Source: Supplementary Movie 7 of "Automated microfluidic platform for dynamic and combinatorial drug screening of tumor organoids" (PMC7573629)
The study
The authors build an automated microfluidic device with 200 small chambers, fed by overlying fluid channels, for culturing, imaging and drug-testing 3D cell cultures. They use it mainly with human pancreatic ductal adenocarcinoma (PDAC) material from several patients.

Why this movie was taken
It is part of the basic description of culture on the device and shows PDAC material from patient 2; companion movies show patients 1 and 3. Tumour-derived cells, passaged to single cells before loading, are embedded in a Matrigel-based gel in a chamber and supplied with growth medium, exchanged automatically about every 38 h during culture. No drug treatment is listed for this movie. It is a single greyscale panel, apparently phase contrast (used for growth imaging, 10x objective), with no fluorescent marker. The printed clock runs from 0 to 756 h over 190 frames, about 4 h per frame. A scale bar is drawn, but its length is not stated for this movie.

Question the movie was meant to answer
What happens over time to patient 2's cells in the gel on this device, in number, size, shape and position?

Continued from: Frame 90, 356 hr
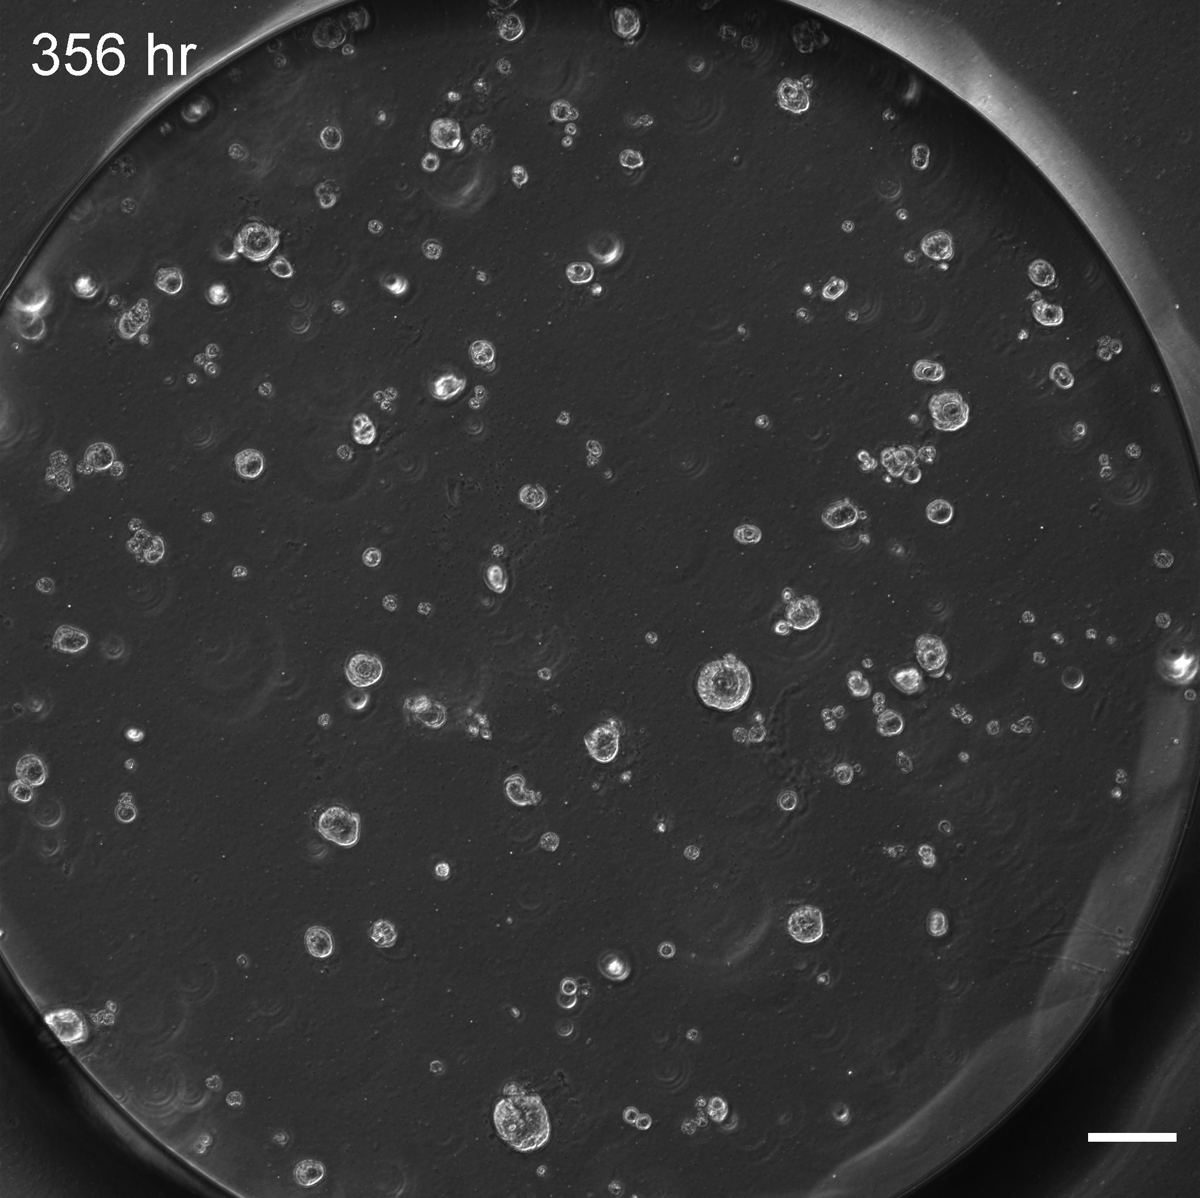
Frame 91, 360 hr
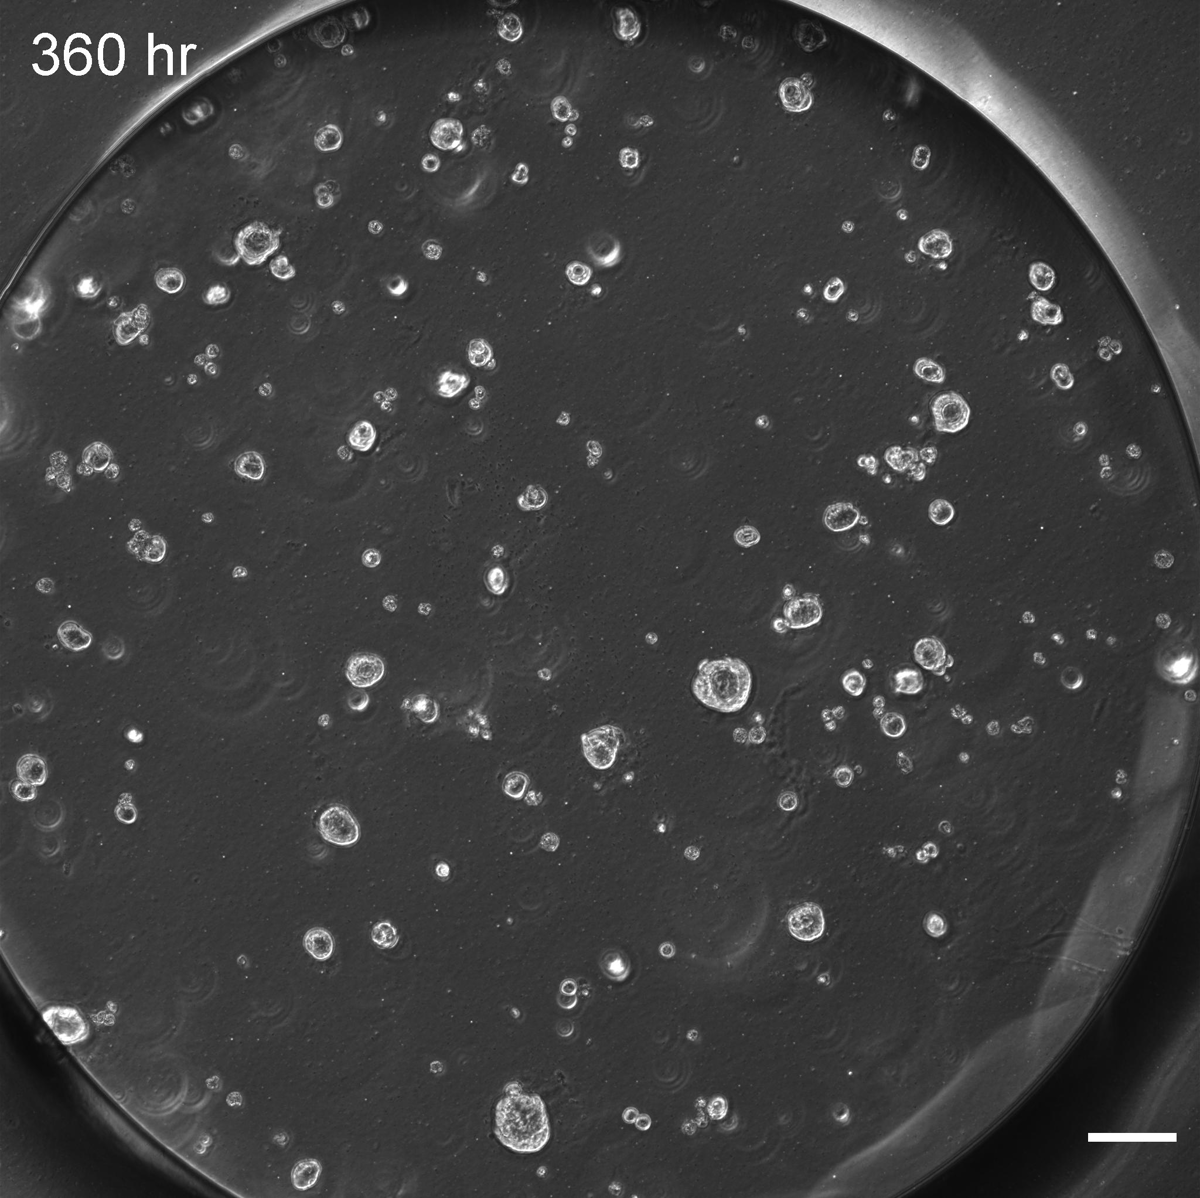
The cohesive carcinoma bodies spend these 4 h reshaping in opposite directions, with little net growth, as expected if each tunes its own cortical tension and adhesion. Near the lower centre, a crescent-shaped body closes into a compact round one and leaves small granular pieces beside it, another case of cohesive cells separating from neighbours that probably adhere poorly. The lobed body to its lower left smooths into an oval, and an elongated body in the upper left becomes rounder. Meanwhile, a nearly round body just left of that one becomes lopsided and notched, so rounding is not synchronised across the chamber.

The largest central body bulges along one side, yet its thick wall still surrounds a distinct granular centre. The internal organisation therefore survives the change in outline, modestly supporting a stable layered structure; a granular centre could be cells or debris as easily as a fluid-filled lumen. Most small granular singles remain fixed and unchanged.

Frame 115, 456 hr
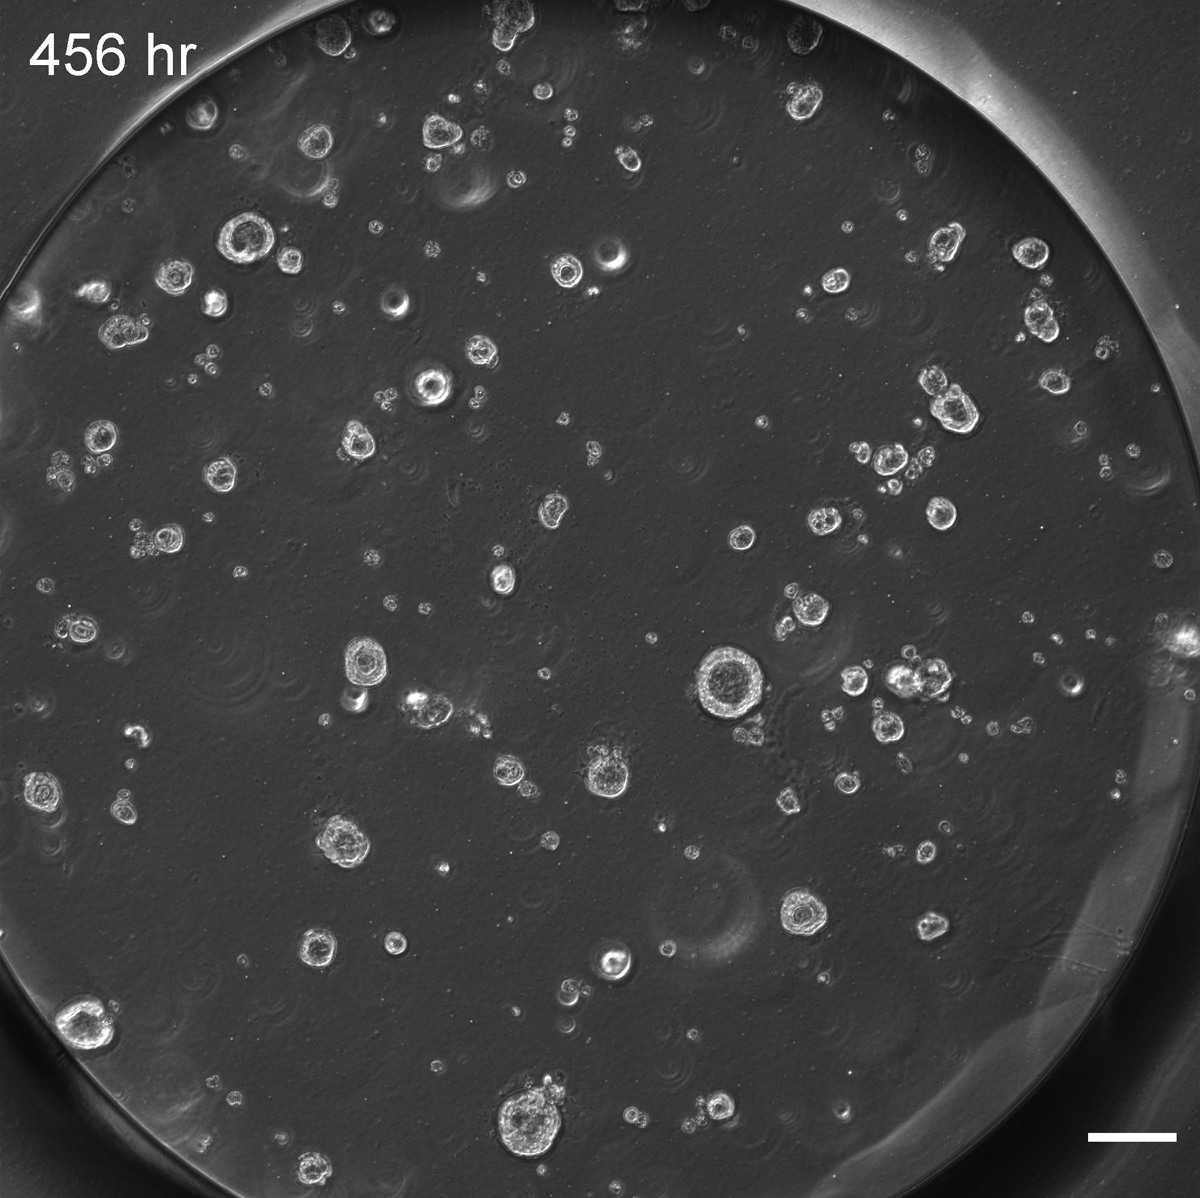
A subset of the carcinoma bodies is now organising into thick-walled hollow or layered structures, which strengthens the lumen idea without proving it. The largest central body keeps its inner ring throughout and widens by roughly a fifth to a quarter into a smooth sphere. The lumpy upper-left body becomes similarly ringed by about 388 h, and the body at the lower-left wall also holds a clear ring for much of this time. Cells in the wall are probably polarising around a centre opened by secretion or inner-cell death, while tension smooths the outside; the granular centres could still hold cells or debris.

This organisation is reversible: the upper-right body has its widest centre around 400–408 h, then narrows it, sprouts bumps from about 444 h and is angular against a small neighbour by 456 h, with the ring indistinct. The large lower-edge body stays knobbly and the lower-left oval turns bumpy, so size alone does not produce a ring. Two touching bodies near the left wall become one by 376 h, another probable fusion. Most small granular singles remain inert, so fewer separate bodies need not mean death.

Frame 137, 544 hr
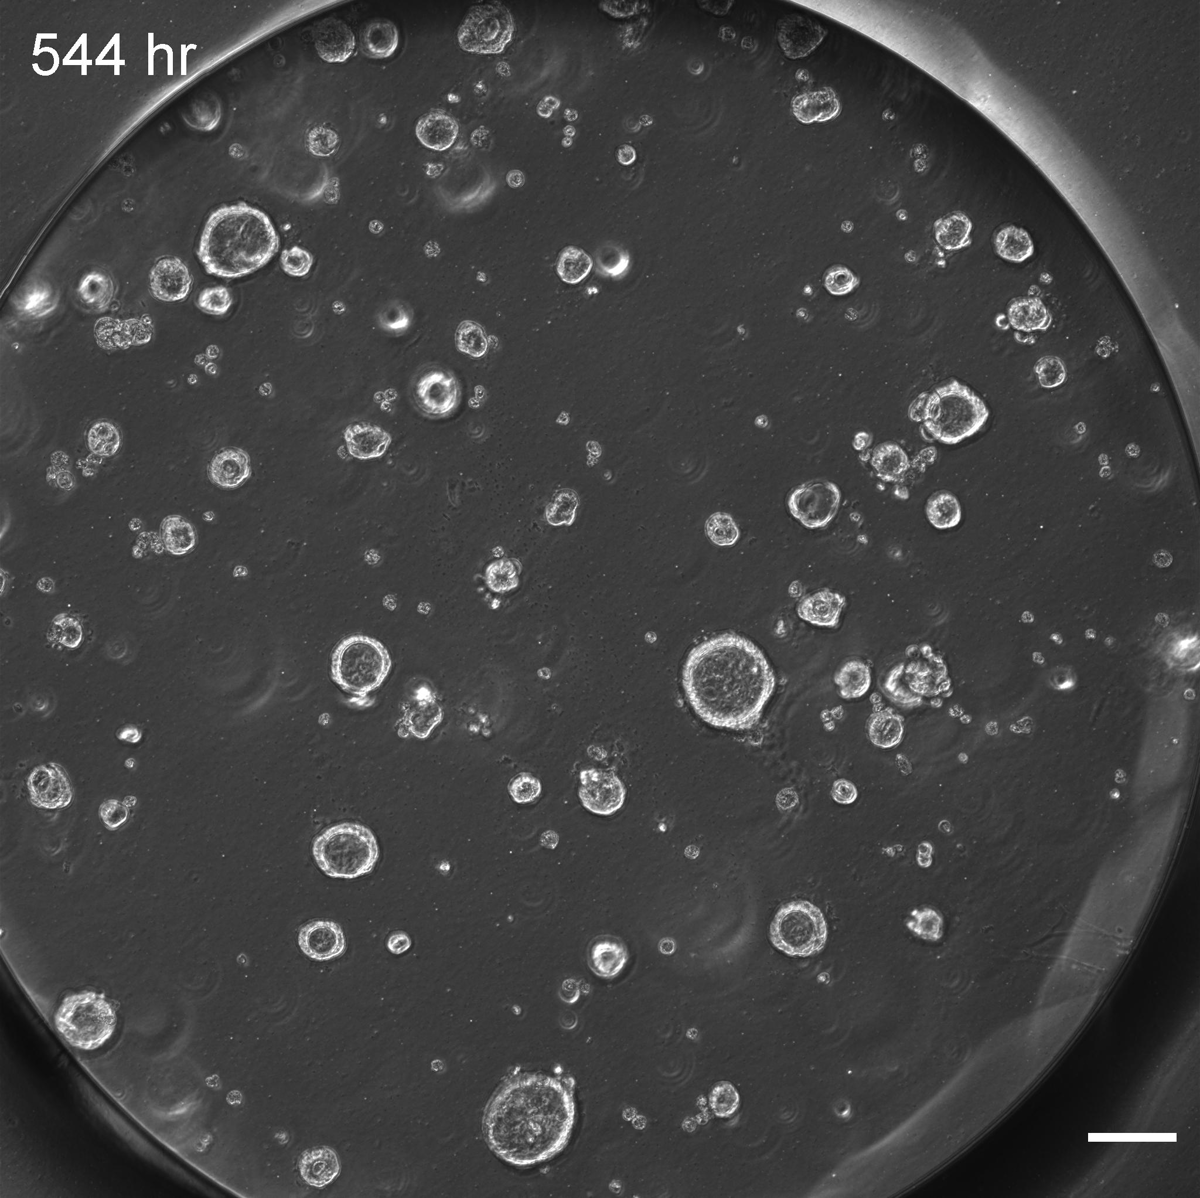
Several carcinoma bodies are now inflating into smooth, thick-rimmed cysts, the strongest evidence yet that they have rebuilt epithelium around a lumen. The largest central body widens by roughly a third, steadily and without visible fusion. Its centre expands while its wall stays similar or thins slightly, which a solid layered mass would not readily explain. Wall cells are probably pumping ions so that water follows, while division or stretching supplies the larger wall; mouse pancreatic carcinoma organoids open lumens both by fluid intake and by death of central cells (PMC11269295), so the granular centre may also hold shed cells.

The upper-left body follows, and the left-central one gains a wider centre. The upper-right body rounds up around a clear ring again by about 484 h, the knobbly lower-edge body smooths and opens by 500 h, and the lower-left oval by about 516 h. Their earlier knobbly or ring-poor state was therefore a delay or reversible phase. A small granular body above the largest one becomes a pale, thin-walled sphere.

A small body left of the lower centre instead turns lobed around 500 h, then re-rounds amid fragments. Most granular singles remain inert.

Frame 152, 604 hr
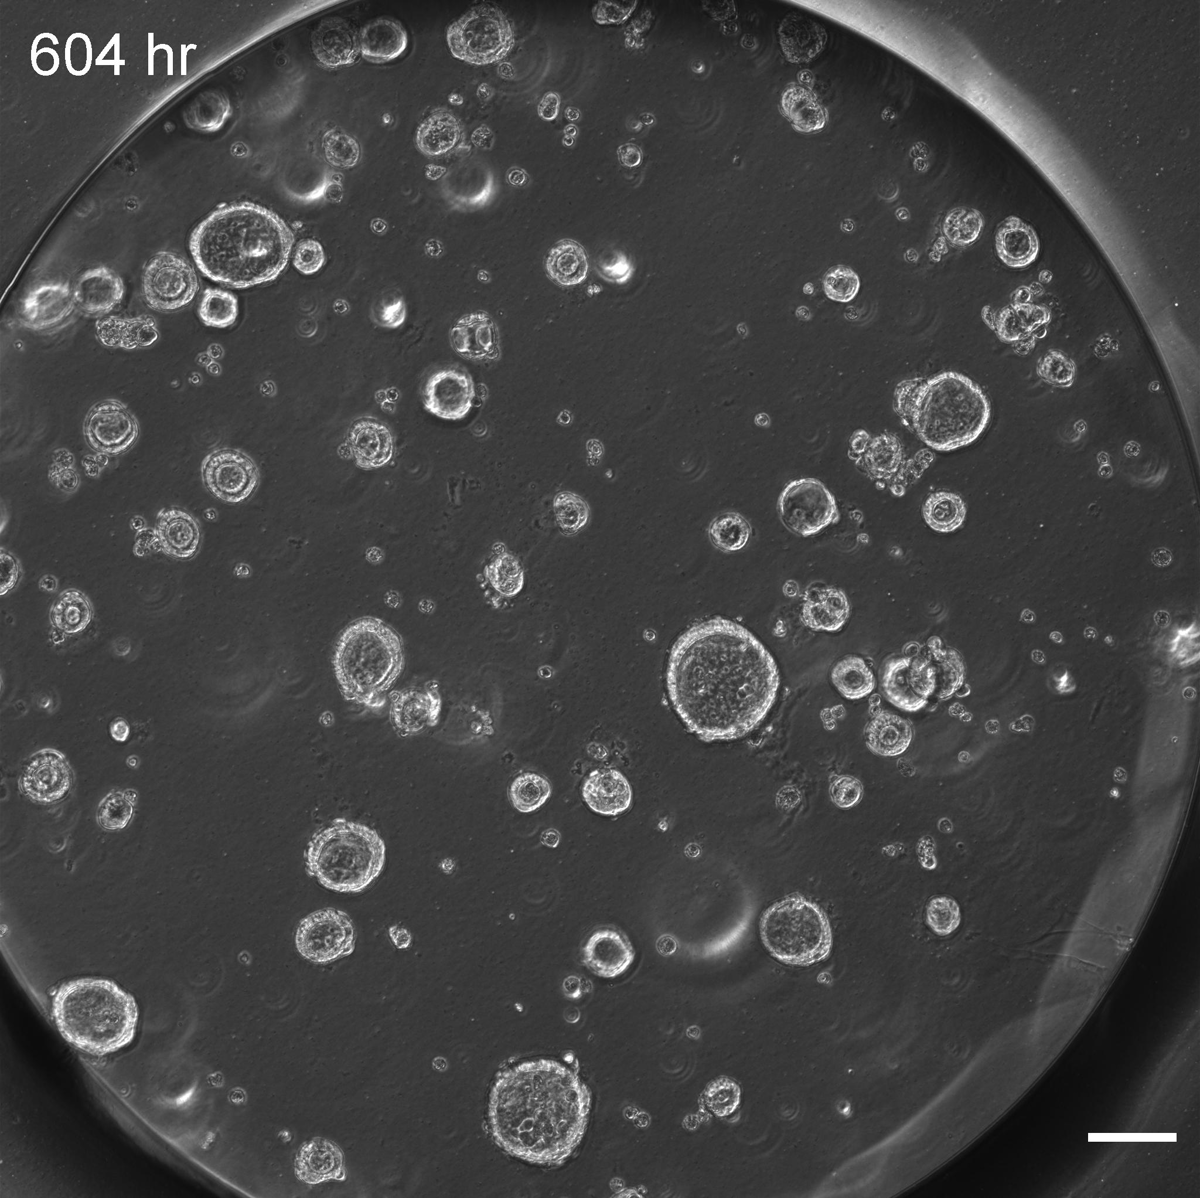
Cyst inflation is continuing in the leading carcinoma bodies. Every body, inert singles included, looks about 7% wider from 548 h, so that single step is a focus change rather than growth. After it, the largest central cyst still widens by about 15%, roughly half as much volume again if it is spherical, while keeping a thick wall. By 604 h a cobblestone mosaic covers its face, so its granular centre is probably largely epithelium seen face-on. That fits continued fluid secretion matched by division or stretching of wall cells, though phase contrast cannot separate these. The upper-left cyst grows around a refractile body, perhaps shed cells. The lower-left wall body expands by about a quarter and smooths, whereas the lower-edge cyst gains little.

Several small bodies near the left wall show sharper concentric rings, but these appear with the focus step, so they are weak evidence for new lumens. Right of the largest cyst, a ringed body rounds out of its ragged cluster.

Cohesion still fails locally: a round body near the upper-right wall becomes a lobed cluster by about 576 h. A small smooth body below and right of the lower-left oval turns ragged between 588 and 592 h but is drawing together again by 604 h, so at least some of its cells survive. Most granular singles stay inert.

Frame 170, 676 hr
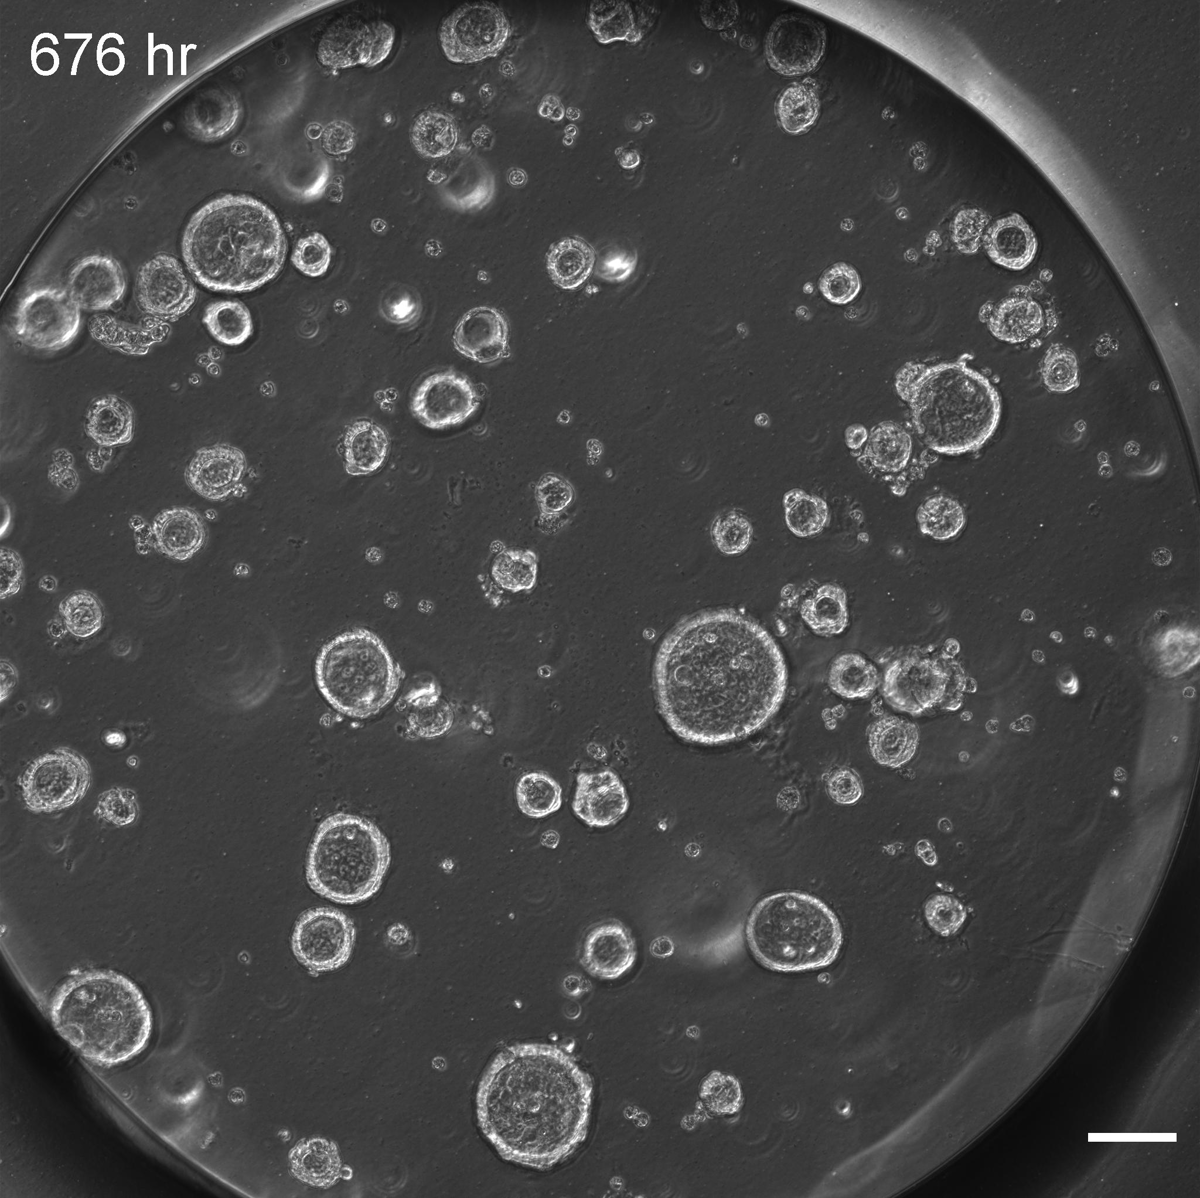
The leading cysts are still inflating while one smaller cyst fails abruptly and begins to recover, so lumen growth probably depends on keeping the epithelium intact. The largest central cyst widens by about an eighth behind a continuous wall, and small round bodies become distinct inside it from about 632–652 h, probably shed or dying cells. The cyst right of the lower centre widens by about a quarter and gains similar refractile contents. The left-central one is slightly dented at about 612–616 h and round again by 628 h, with its inner ring unbroken.

In contrast, the smooth, pale-centred cyst above the largest one distorts from 612 h, then shrinks within 4 h, between 616 and 620 h, to a small lobed body. Rupture or leakage followed by actomyosin contraction fits this best, which supports a fluid-filled lumen. The remnant compacts and shows a new dark centre by about 656–676 h, so its cells probably survived and started reopening a lumen.

Near the upper-right wall, the lobed cluster compacts again, and two touching bodies at the upper edge join into one lobed mass. Several small bodies toward the left wall keep their size but show less distinct rings. Most granular singles stay inert.

